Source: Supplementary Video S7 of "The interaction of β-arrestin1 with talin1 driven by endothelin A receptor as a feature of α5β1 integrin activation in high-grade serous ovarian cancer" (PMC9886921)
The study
The authors grow human ovarian cancer cells as spheroids, place them on a layer of human primary mesothelial cells, and test how endothelin-1 (ET-1), its receptor ETAR and integrin α5β1 affect the interaction of the two cell types.

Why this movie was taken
It is one of a set comparing treatments. Here both inhibitors are given without added ET-1: ambrisentan (AMB, ETAR antagonist) and ATN161 (peptide antagonist of integrin α5β1), each listed at 1 µM. One spheroid lies on a mesothelial monolayer grown on fibronectin. Magenta is most likely CellTracker Deep Red, loaded into the mesothelial cells before plating; the cancer cells are unlabelled and seen in the grey phase-contrast image. The spheroid is probably SKOV3, but the text also mentions OVCA433. Single panel, epifluorescence time-lapse, 20× objective, one image every 30 min for 24 h according to the methods. No clock or scale bar is printed; many frames in the file are repeats.

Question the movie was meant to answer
With both inhibitors and no added ET-1, does the labelled mesothelial layer under and around the spheroid change over time, and does the spheroid itself change?

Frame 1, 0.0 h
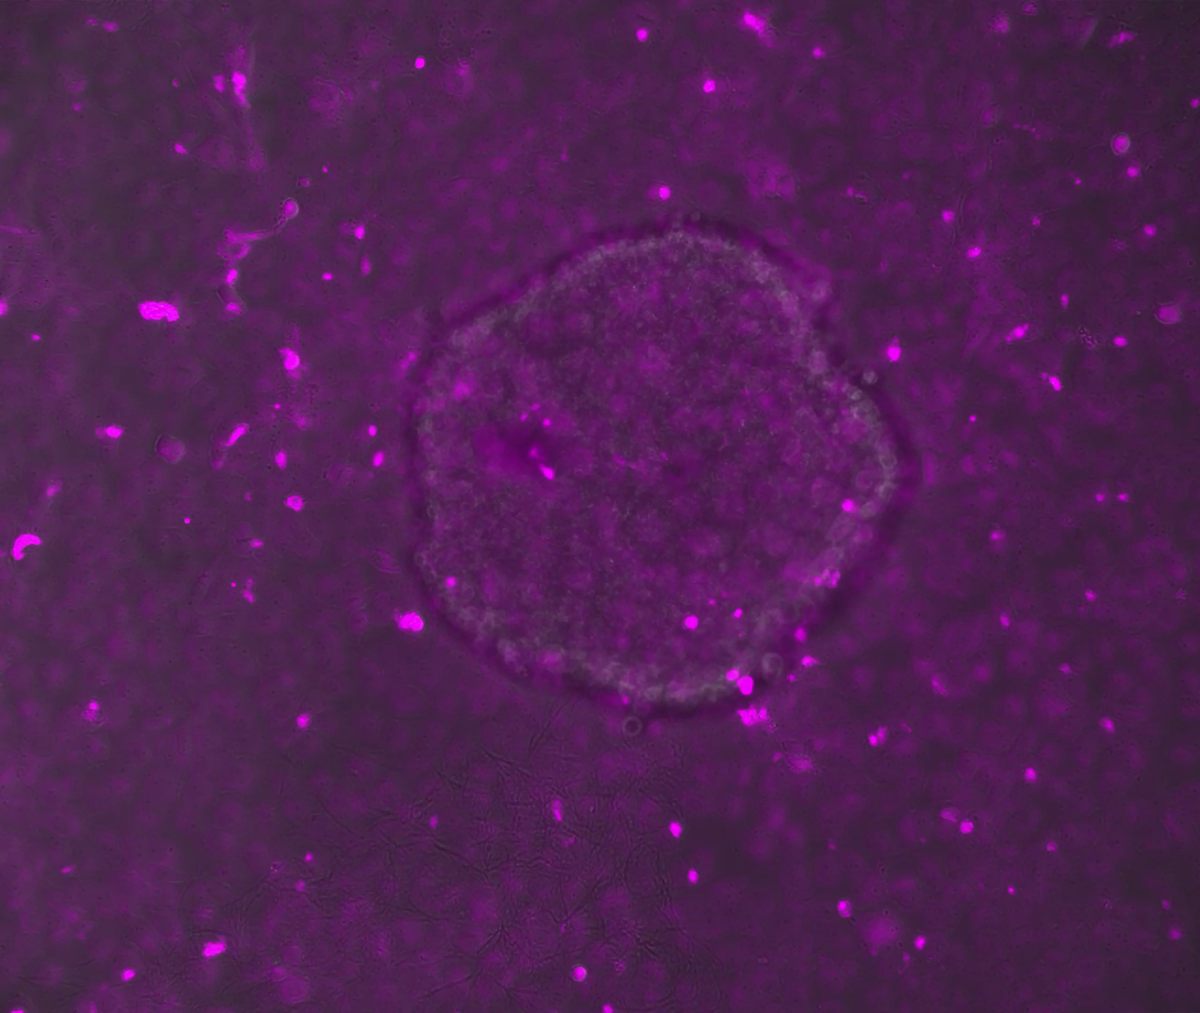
The system is a model of the first step in peritoneal spread of ovarian cancer: a ball of unlabelled tumour cells meets the mesothelium, the cell sheet that lines the abdominal cavity and shields the matrix below. In other work, spheroids attach through integrins such as α5β1, which binds fibronectin, and then use actomyosin pulling to pry mesothelial cells off the matrix and spread into the gap. ET-1 acting through ETAR, a G-protein-coupled receptor, can promote such adhesive and invasive behaviour. Here ambrisentan blocks ETAR and ATN161 targets α5β1, with no ET-1 added, so the movie tests how much clearance remains from any ET-1 the cells make themselves and from other adhesion routes.

At the start the spheroid is compact and cohesive, with a smooth, sharply bounded rim of rounded cells and only a few loose cells beside it, and no spread skirt. The mesothelial dye, probably CellTracker, forms a dim, mottled layer that continues around and beneath the spheroid with no clear hole, so the sheet seems uncleared, although defocus through the thick spheroid blurs that region. The scattered small, intense bodies are probably rounded or dying mesothelial cells and fragments with concentrated dye.

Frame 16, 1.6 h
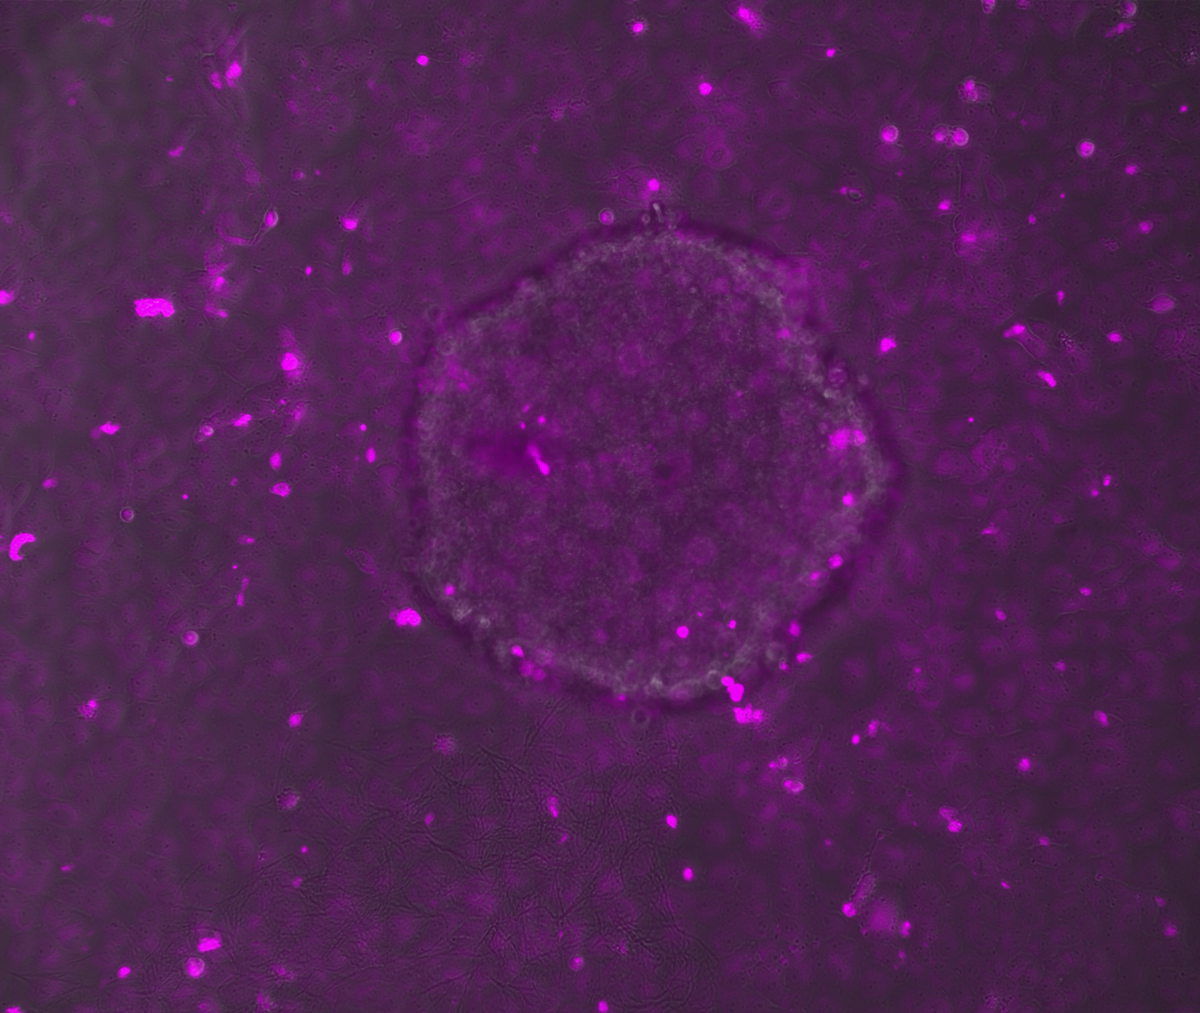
The spheroid holds together and shows no invasive spreading in this first hour and a half. Its margin stays sharply bounded with no skirt of flattened cells, and the shallow indentation on one flank evens out slightly. That fits cell-cell adhesion and cortical tension rounding the aggregate, though settling could do the same. A few rounded cells protrude or loosen at the rim, but none visibly crawls onto the mesothelium.

The dyed mesothelial layer still continues up to and apparently beneath the spheroid, and flat cells with visible outlines and nuclei fill the surroundings, so no clearance is evident. It is too early to credit the inhibitors, since in other work clearing often takes several hours.

Individual labelled cells do change. Away from the spheroid, where only flat cells lay at 0.5 h, a knobbly, blebbing cell and granular patches appear at 1.0 h, and smooth labelled spheres, two of them paired, replace them by 1.6 h. Local rounding with blebbing, as in a dying or dividing cell, therefore explains these better than cells settling ready-made from the medium. One elongated cell keeps its long, thin process, though less of it shines. A bright clump appears on the spheroid's rim late in the interval; attached mesothelial cells or debris, or a focus shift, could account for it.

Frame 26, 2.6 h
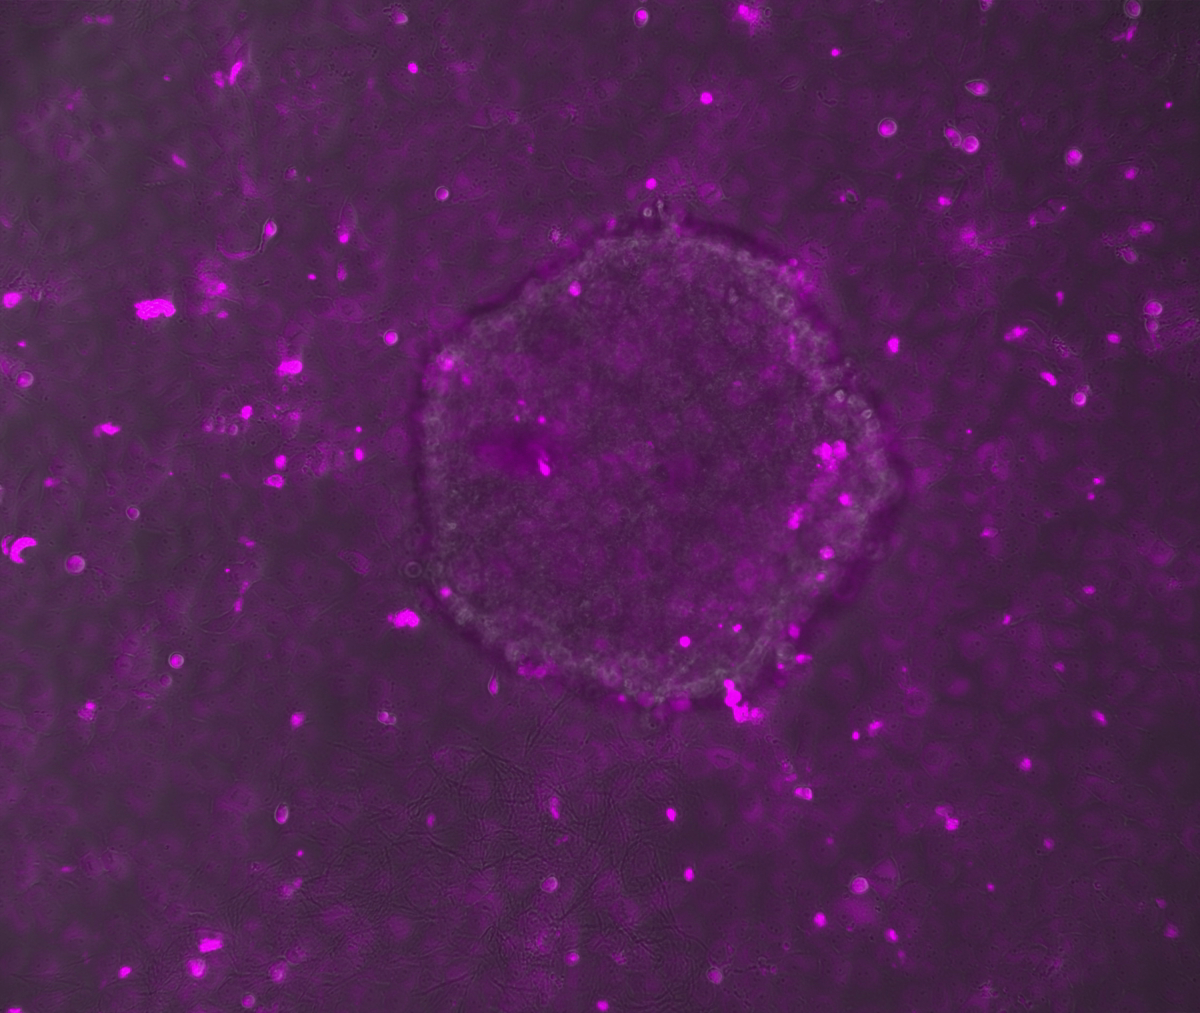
The spheroid still behaves as a cohesive aggregate rather than an invading one. Its outline barely changes, no cells fan out onto the mesothelium, and the dyed layer shows no gap opening at its border. The layer directly beneath remains hard to judge through the thick spheroid.

The surface of the spheroid is active, though. On one flank the labelled clump resolves into several rounded bodies and ends up farther inside the margin, another bright body appears near it, and the rim cells outside look more individually rounded. The tumour cells are probably rearranging and carrying attached mesothelial cells or debris along, although slight tilting or settling could also do this.

More rounded labelled cells appear around the spheroid. One near a pair of elongated cells goes from a blur to a sharp sphere, as a settling cell or one rounding up out of the sheet might. The spheres that formed at 1.6 h stay round an hour later; daughter cells would usually have begun to flatten, so dying or extruded cells look more likely than division. A few loose cells bear thin tails or pointed ends, so some probably still adhere. None of this yet separates an inhibitor effect from the normal early lag.

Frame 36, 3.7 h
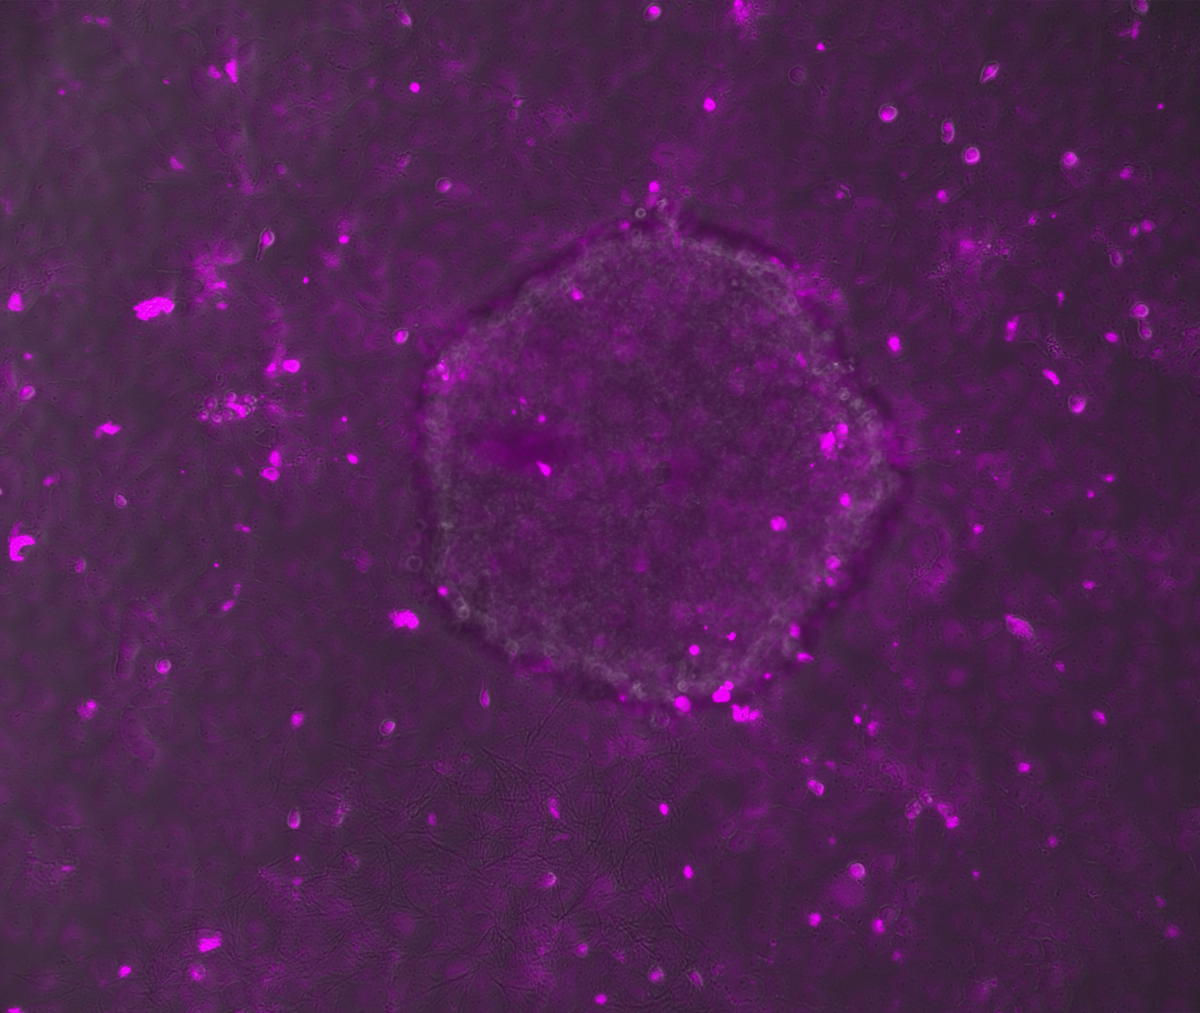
The spheroid remains cohesive and still does not invade: its outline hardly changes, no tumour cells fan out, and the dyed mesothelial layer runs up to its border without a visible gap. Adhesion between tumour cells therefore still holds the aggregate together, but at under four hours this could be normal lag as much as ETAR and α5β1 blockade.

Labelled bodies on the rim keep shifting. The clump at the lower margin separates, one part lying along the spheroid edge and another staying just outside, while another bright body appears beside it by 3.1 h. Local rearrangement of rim cells probably moves these attached cells or debris, though settling could add more.

Away from the spheroid, an elongated labelled cell that has carried a long curved process since the start loses most of it between 3.1 and 3.7 h and keeps only a short tail, so its far attachment has probably let go. Two other sites become clusters of small, granular or bubble-like labelled bodies, which suggests blebbing and fragmentation of dying mesothelial cells. Without a death marker, clumping debris remains possible. Their distance from the rim argues against direct clearance by the tumour.

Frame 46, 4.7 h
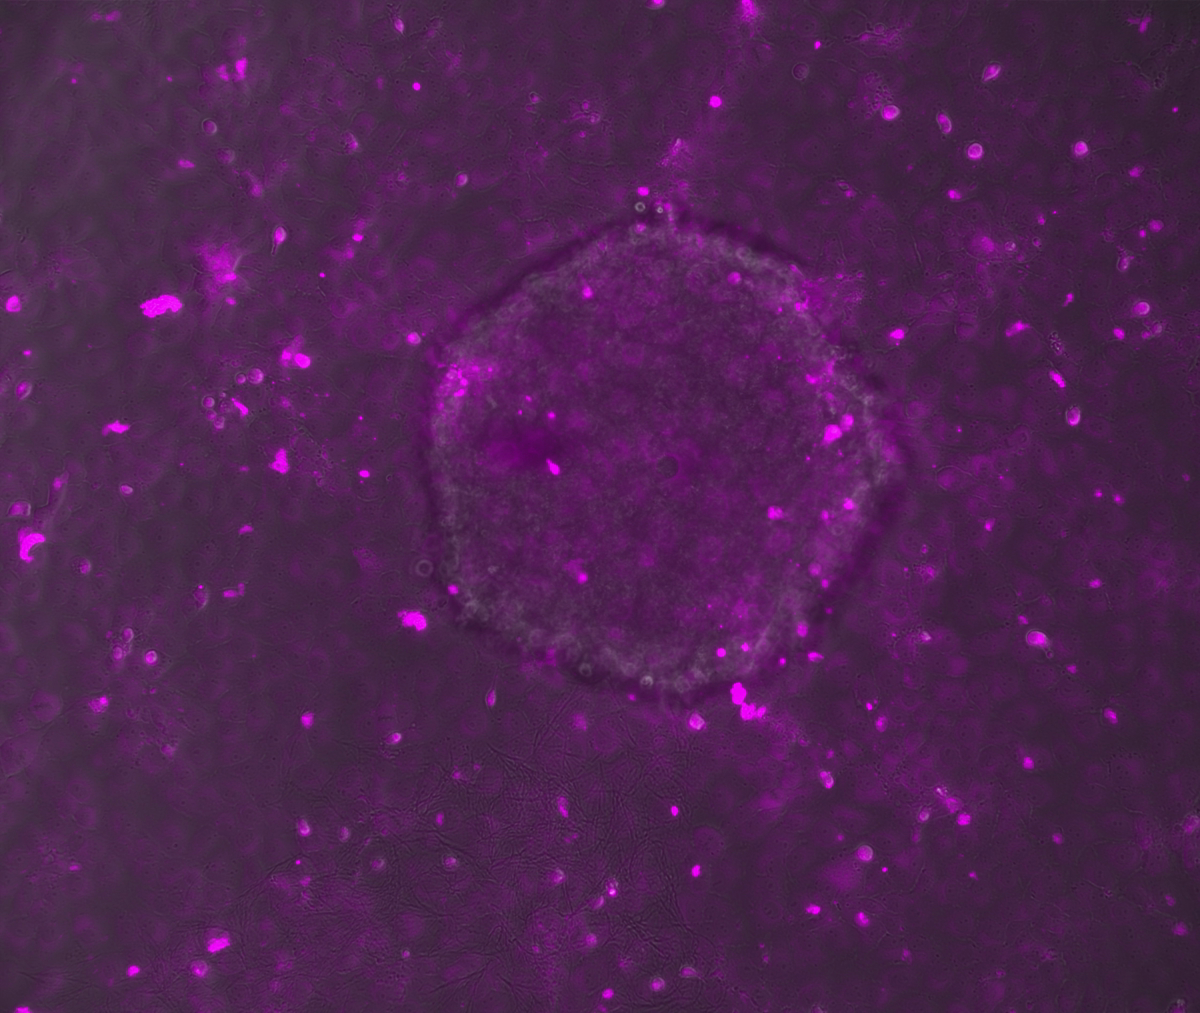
The spheroid stays cohesive and may be tightening slightly rather than invading. Its lower margin draws inward a little, and a labelled body that sat on that rim ends up just outside it, rounded and separate. Contraction or rearrangement of rim tumour cells could shed a loosely held cell this way, although slight tilting or settling would look similar. No skirt of flattened tumour cells forms, and the mesothelial layer shows no gap at the border; the layer underneath remains hard to judge.

By 4.2 h a labelled patch on the opposite flank has brightened, and it then resolves into several small bodies, while another body appears within the outline. Mesothelial cells or debris are probably collecting on the spheroid, or moving into focus.

One granular cluster away from the spheroid, which I read as possible fragmentation, has separated into a few rounded bodies, so a loosening clump of cells or debris now seems at least as likely. The low invasion fits blockade, but early lag still explains it equally well.

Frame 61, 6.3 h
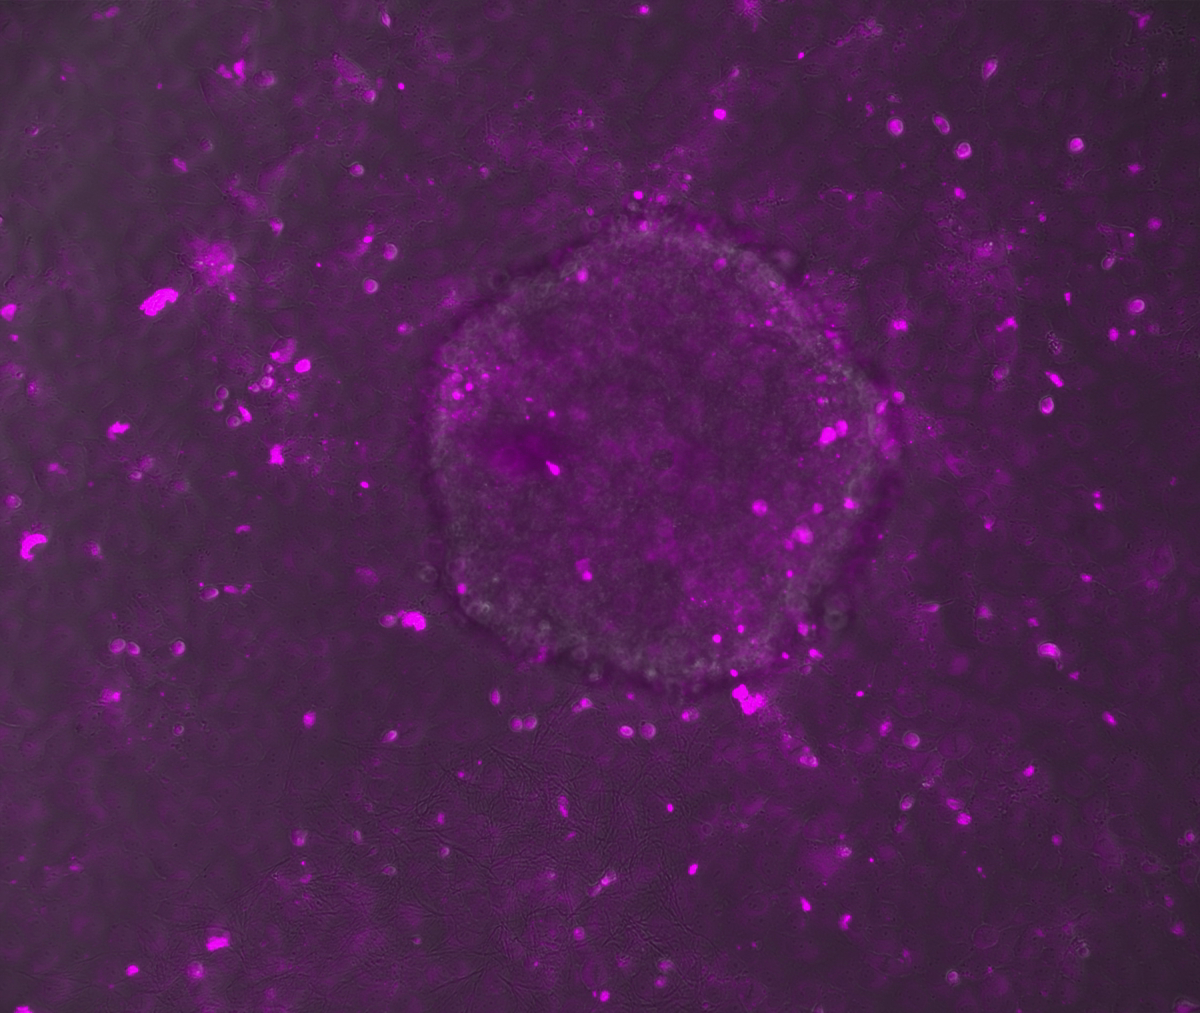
The spheroid still holds as one aggregate and does not invade at just over six hours. It is compacting instead: its outlined area is now about 4% smaller than at 1 h, with the lower margin drawing in. Its surface loosens locally at the same time. Along the lower flank, one or two unlabelled rounded cells bulge from the rim from about 5.2 h and remain there at 6.3 h. They are probably tumour cells with weakened neighbour contacts; none flattens or crawls onto the mesothelium, so this is not yet spreading.

Labelled material keeps gathering at the same side. Small bodies appear just outside the rim at 5.2 h and persist as a rounded body against it, while a diffuse patch within the outline condenses into a sphere by 5.7 h. Mesothelial cells or debris are probably sticking to the spheroid and rounding, though a focus change could contribute.

Several rounded labelled cells, some paired, now lie beyond the lower margin, and some of them formed there: a granular patch appears over flat cells at 4.7 h, becomes a row of knobbly bodies at 5.2 h, and smooth spheres sit at the site by 6.3 h. Blebbing and rounding, probably of dying or extruded cells, fits better than settling; division remains possible. Flat cells still fill the sheet around them, and no gap shows at the border.

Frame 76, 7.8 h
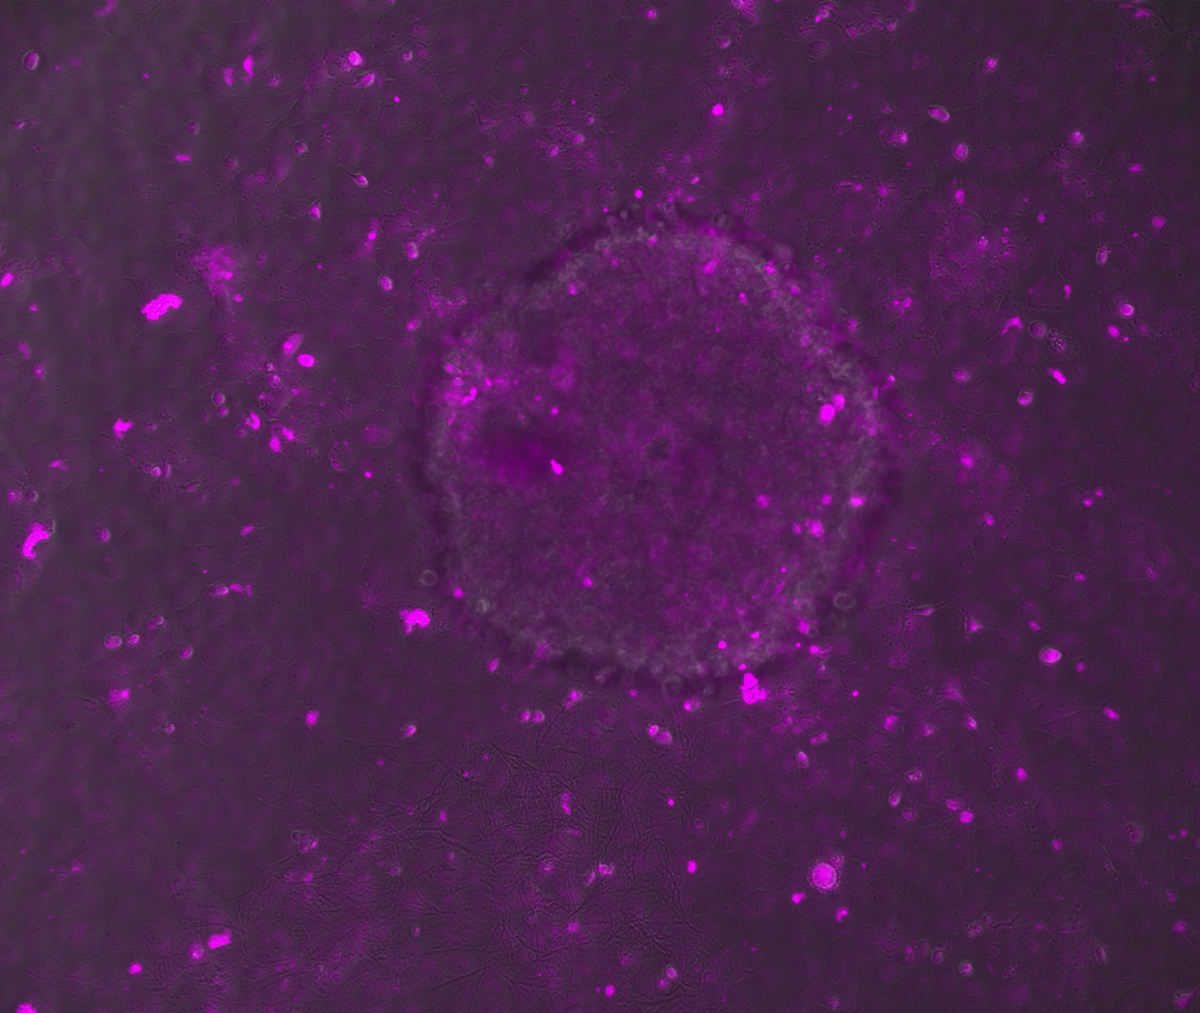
The spheroid remains a closed, cohesive aggregate at nearly eight hours and smooths part of its contour rather than invading. The corner on the flank facing the sparser labelled cells flattens, and the labelled bodies clinging there fade or leave, mostly by 7.8 h. Tension and adhesion among rim tumour cells probably smooth the contour, though tilting or a focus change could hide that material. Unlabelled rounded cells still sit at the lower rim, and several more now stand out along the upper rim, so tumour cells are loosening at more than one place, but none flattens onto the mesothelium.

The attached labelled clump at the lower margin changes from an angular mass into a knobbly group of smaller bodies, consistent with rounding or breakup of adherent mesothelial cells or debris.

Farther away, a mesothelial cell rounds up where it lay. Until 7.3 h a broad, flat, diffusely labelled cell occupies the site; at 7.8 h a compact, intensely labelled sphere ringed by small blebs has taken its place. Such abrupt rounding with blebbing suggests cell death, and its distance from the tumour argues against clearance as the cause. The dyed layer shows no gap at the spheroid border. Persistent non-invasion fits blockade, but this movie alone cannot show that the inhibitors cause it.

